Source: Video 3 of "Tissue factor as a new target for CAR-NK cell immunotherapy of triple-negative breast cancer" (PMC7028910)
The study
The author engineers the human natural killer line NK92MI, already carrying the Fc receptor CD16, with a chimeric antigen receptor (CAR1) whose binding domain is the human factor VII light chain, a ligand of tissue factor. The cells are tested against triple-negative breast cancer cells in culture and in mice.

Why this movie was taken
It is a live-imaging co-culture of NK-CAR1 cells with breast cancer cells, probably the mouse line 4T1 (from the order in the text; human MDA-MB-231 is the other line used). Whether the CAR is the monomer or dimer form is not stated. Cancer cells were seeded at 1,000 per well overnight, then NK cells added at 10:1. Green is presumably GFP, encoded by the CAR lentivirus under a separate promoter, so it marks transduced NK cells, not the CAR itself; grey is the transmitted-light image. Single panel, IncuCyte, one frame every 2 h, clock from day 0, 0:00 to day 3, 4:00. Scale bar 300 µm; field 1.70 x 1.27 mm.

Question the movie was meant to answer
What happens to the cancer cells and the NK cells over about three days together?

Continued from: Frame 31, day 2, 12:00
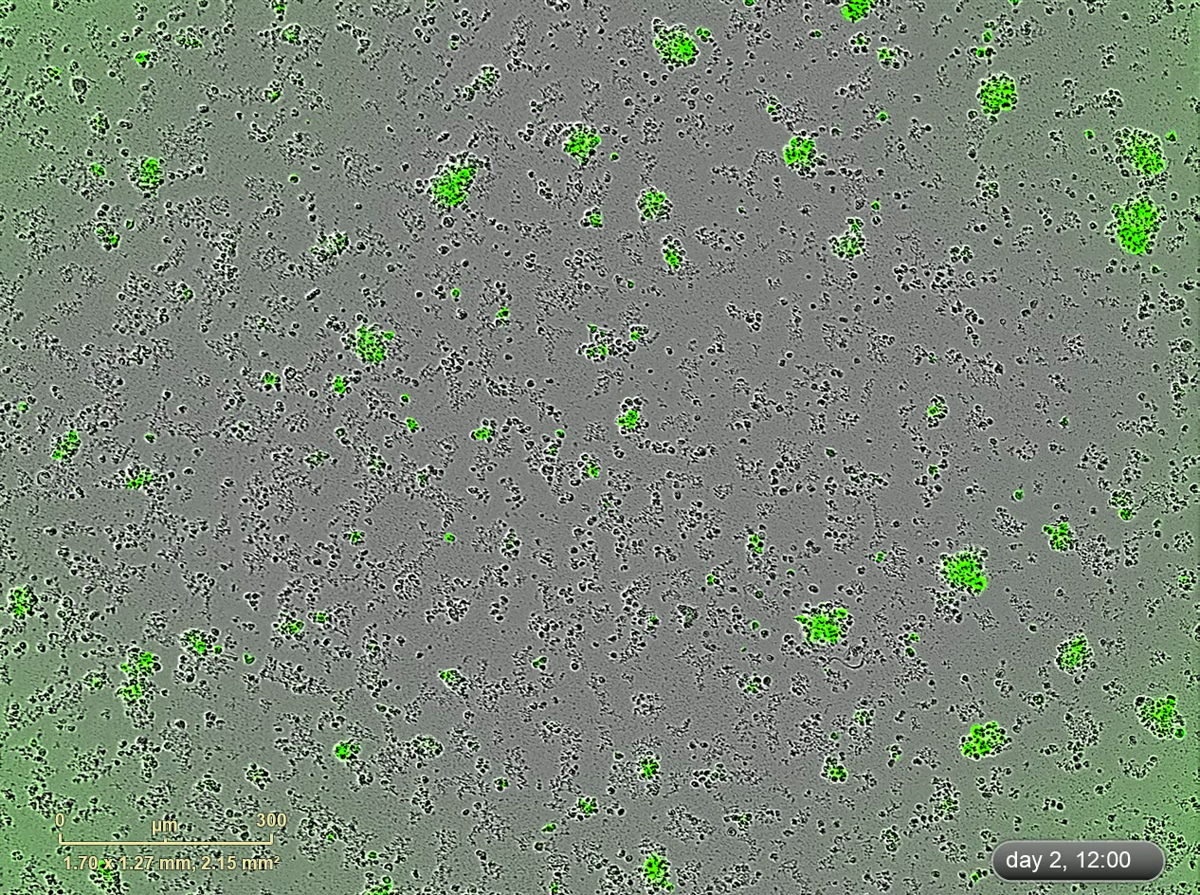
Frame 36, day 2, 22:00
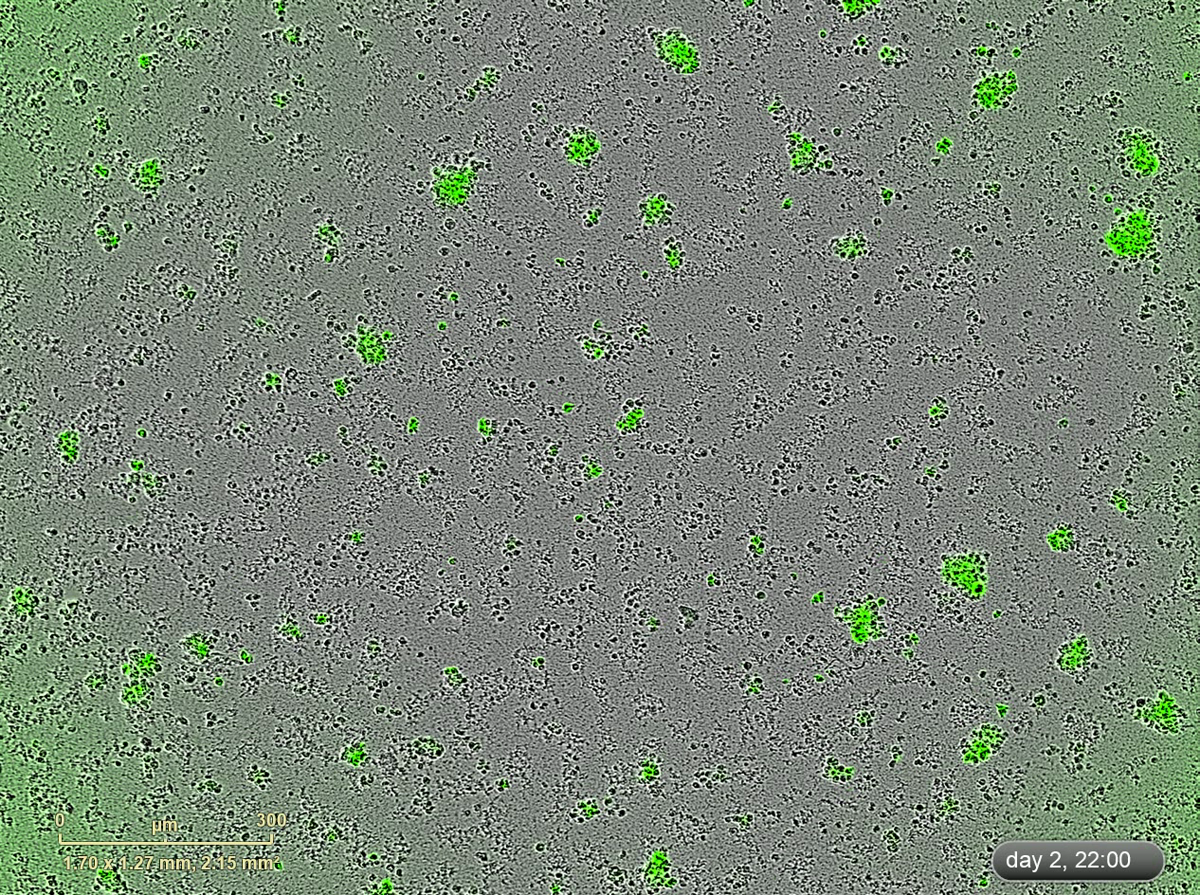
The spaces between NK clusters are now filling with a nearly continuous lawn of fine particles, while the coarser granular patches lose their edges. Patches still alternate with clearer gaps at 12:00, especially on the right; by 18:00 the whole culture is stippled, and by 22:00 the gaps are almost filled. Such steady, widespread increase fits a multiplying microbe better than fragments from the few visible tumour cells. The particles are near the resolution limit, so their kind cannot be named; settling debris or a focus change could contribute.

Many NK cells still hold GFP and adhere. In the lower right, one cluster travels about 50 µm, mostly before 16:00, then stays put but becomes ragged. The abutting pair near the right edge remains unfused, so contact no longer guarantees rounding together. A cluster in the upper middle loosens and dims, suggesting local death or dispersal.

The rounded spindle-shaped target stays a compact lump. No spreading tumour colony is evident, but the lawn could hide attached cells, so late tumour clearance cannot be credited to NK killing.

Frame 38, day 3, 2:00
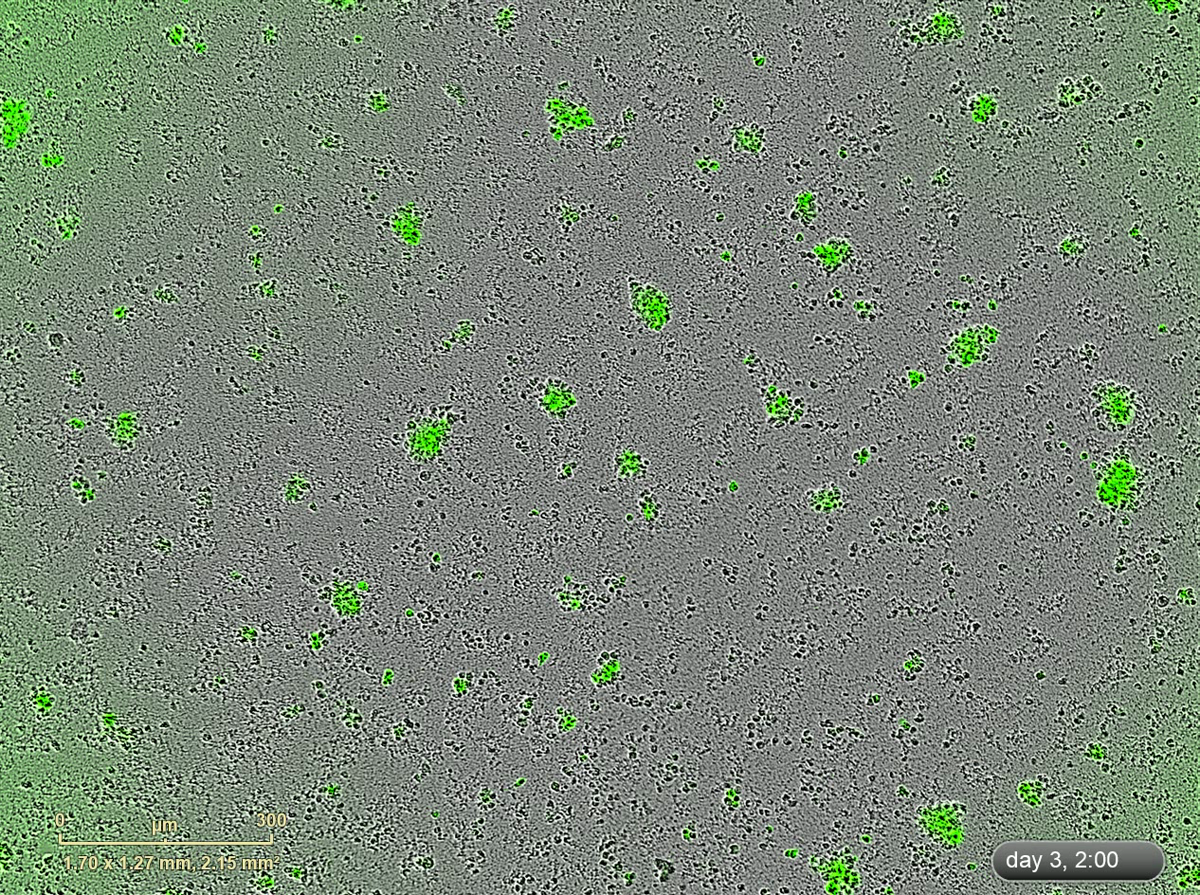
The fine particles now form an almost continuous lawn between NK clusters, while the cluster layout barely changes. The lawn fills in further by 0:00, then levels off, though it looks more even by 2:00 as coarser granular patches fade into it. Microbial multiplication remains the best guess, with growth now slowing as space or nutrients run out; the imaging position also jumps by about 0.36 mm before 2:00, so refocusing or particles stirred loose by handling could account for part of that late step.

With the jump removed, most large NK clusters keep their spacing and strong GFP. The pair on the right stays unfused. Nearby, a cluster becomes more elongated with a small GFP-positive lobe, and a smaller NK group closes from roughly 90 to 80 µm, so some local movement and adhesion persist despite the crowding.

The newly exposed strip holds GFP-positive clusters, one irregularly lobed, and no recognisable spread tumour cells. The lawn could hide attached survivors, so this does not show clearance.

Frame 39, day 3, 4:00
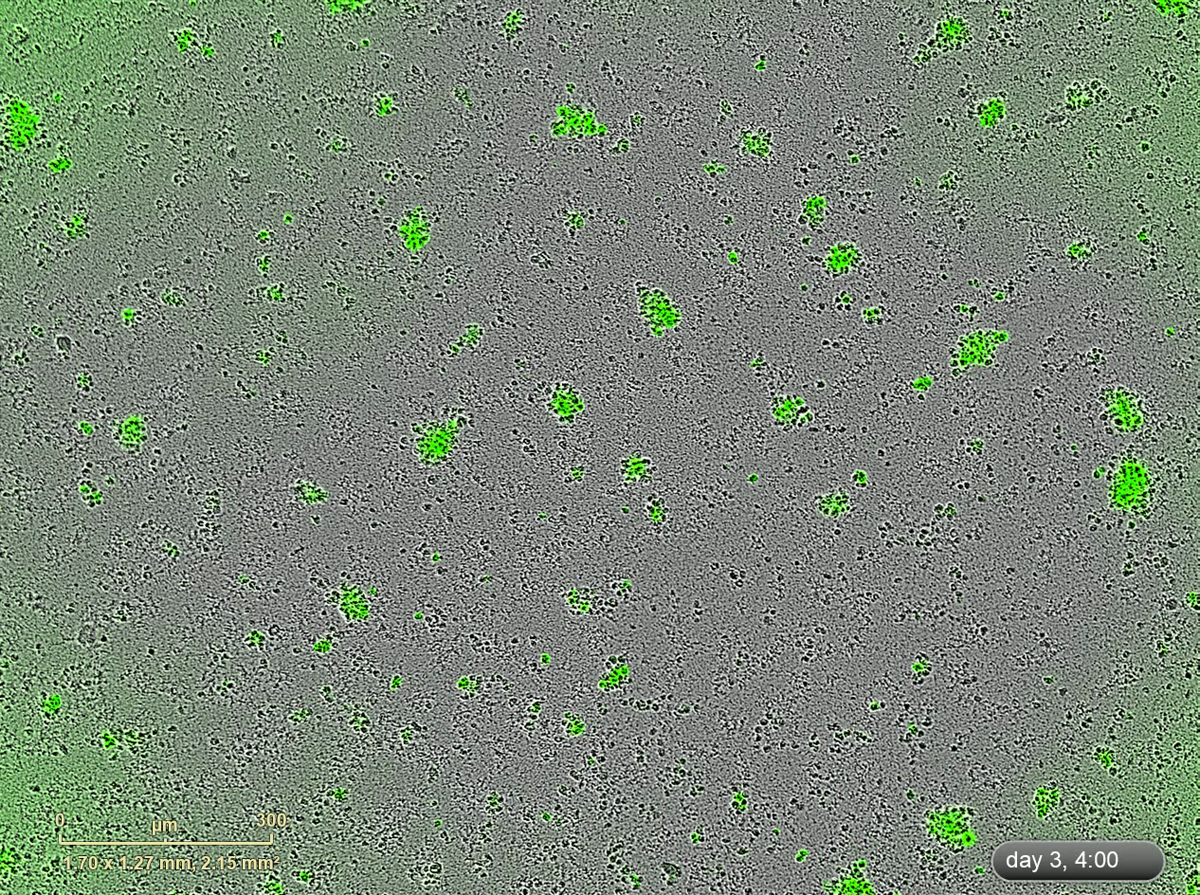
The NK cells remain viable enough to move and adhere after 76 hours, although most clusters hardly change. Once the slight shared shift is removed, a small GFP-positive group right of centre continues its approach to a larger cluster, closing from about 80 to 55 µm. Two steps in the same direction suggest crawling, though slow drift could do the same. Nearby, the GFP-positive lobe blends further into its elongated cluster, as adhesion would produce, while the large pair at the right edge stays unfused. A small cluster in the lower right spreads without clearly losing GFP, so its cells are loosening rather than obviously dying.

The fine-particle lawn persists without a clear increase, and no spreading tumour colony is recognisable. Over three days, the NK clusters outlast any visible tumour growth, and three attached targets collapsed under NK contact at different times, on days 1 and 2, which is the best evidence for killing here. Hidden survivors, a probable contaminant and missing matched controls leave tumour clearance and CAR dependence unproven.

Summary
NK92MI cells kill by contact: CAR1's factor VII light chain, or native receptors, can engage a target and trigger perforin and granzyme release. Here the GFP-positive NK cells mainly adhered to one another. From day 0, 2:00 to day 1, 6:00 their clusters compacted, moved and fused; later, some stayed unfused or dimmed. GFP-filled balloons between day 0, 8:00 and 16:00 suggest that some NK cells died. NK cells sat on a few attached, probable cancer cells, and three of these collapsed: one near the left side by day 1, 2:00, a tapered one by day 1, 10:00 and a spindle-shaped one by day 2, 4:00. A fourth, at the lower edge, kept a process until day 2, 6:00. Granular bodies appeared at day 0, 18:00–20:00, expanded until about day 1, 2:00 and shrank by 6:00. Finer particles spread from day 2, 6:00–8:00 and formed a near-continuous lawn by day 3, 0:00–2:00, probably a microbe. Strongly GFP-positive clusters remained at day 3, 4:00. Summed GFP rose about a fifth by day 0, 12:00, fell back by 22:00 and did not rise again by day 1, 22:00, so the NK population did not visibly expand.

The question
The movie answers this partly. For NK cells it is fairly clear: many persist, keep GFP and cluster for 76 hours, while some seem to die (day 0, 8:00–16:00). For cancer cells it is suggestive. Two attached cells tolerate 26 to 34 hours of visible NK contact and then collapse (day 1, 2:00 and 10:00), a third rounds within two hours late in the culture (day 2, 2:00–4:00), and no spreading tumour colony appears. In two other recordings of the study, with conditions unknown to me, spread cells form sheets by day 2, so attached growth is possible in this kind of assay. But few targets can be identified, the field jumps from day 2, and the late lawn could hide survivors. Without matched target-only and CAR-negative wells or a death dye, neither tumour clearance nor CAR-dependent killing is shown.

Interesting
First, fine particles multiply until they fill the gaps between NK clusters (day 2, 6:00 to day 3, 0:00). One other recording develops a similar lawn later, and one with similar NK clusters stays clear, so it does not come from NK cells alone. Microbial contamination is probable and could itself harm cells; confidence is moderate, because debris and refocusing also fit. Culture, Gram stain, 16S/ITS sequencing and medium-only wells would test it.

Second, the earlier granular bodies rise and shrink together (day 0, 18:00 to day 1, 6:00), and free specks appear between cells as they shrink. The recording with the later lawn shows such bodies at the same hours. They are probably colonies that broke up and later regrew as the lawn, but dispersing cell debris is possible. Annexin V, a membrane-impermeant DNA dye and microbial staining, imaged at higher magnification, would separate these.

Third, NK clusters fuse early, while attached targets hold out for a day or more and fail one at a time. Clustering might keep killers away from targets, targets might differ in tissue factor, or sublethal hits might have to add up, as shown for T cells [PMC8410835]. The fusion and the staggered collapses are well supported; the link between them is a guess. Dispersing NK cells or blocking LFA-1 (which may also weaken synapses), with labelled targets sorted by tissue factor and a caspase reporter, would test it.

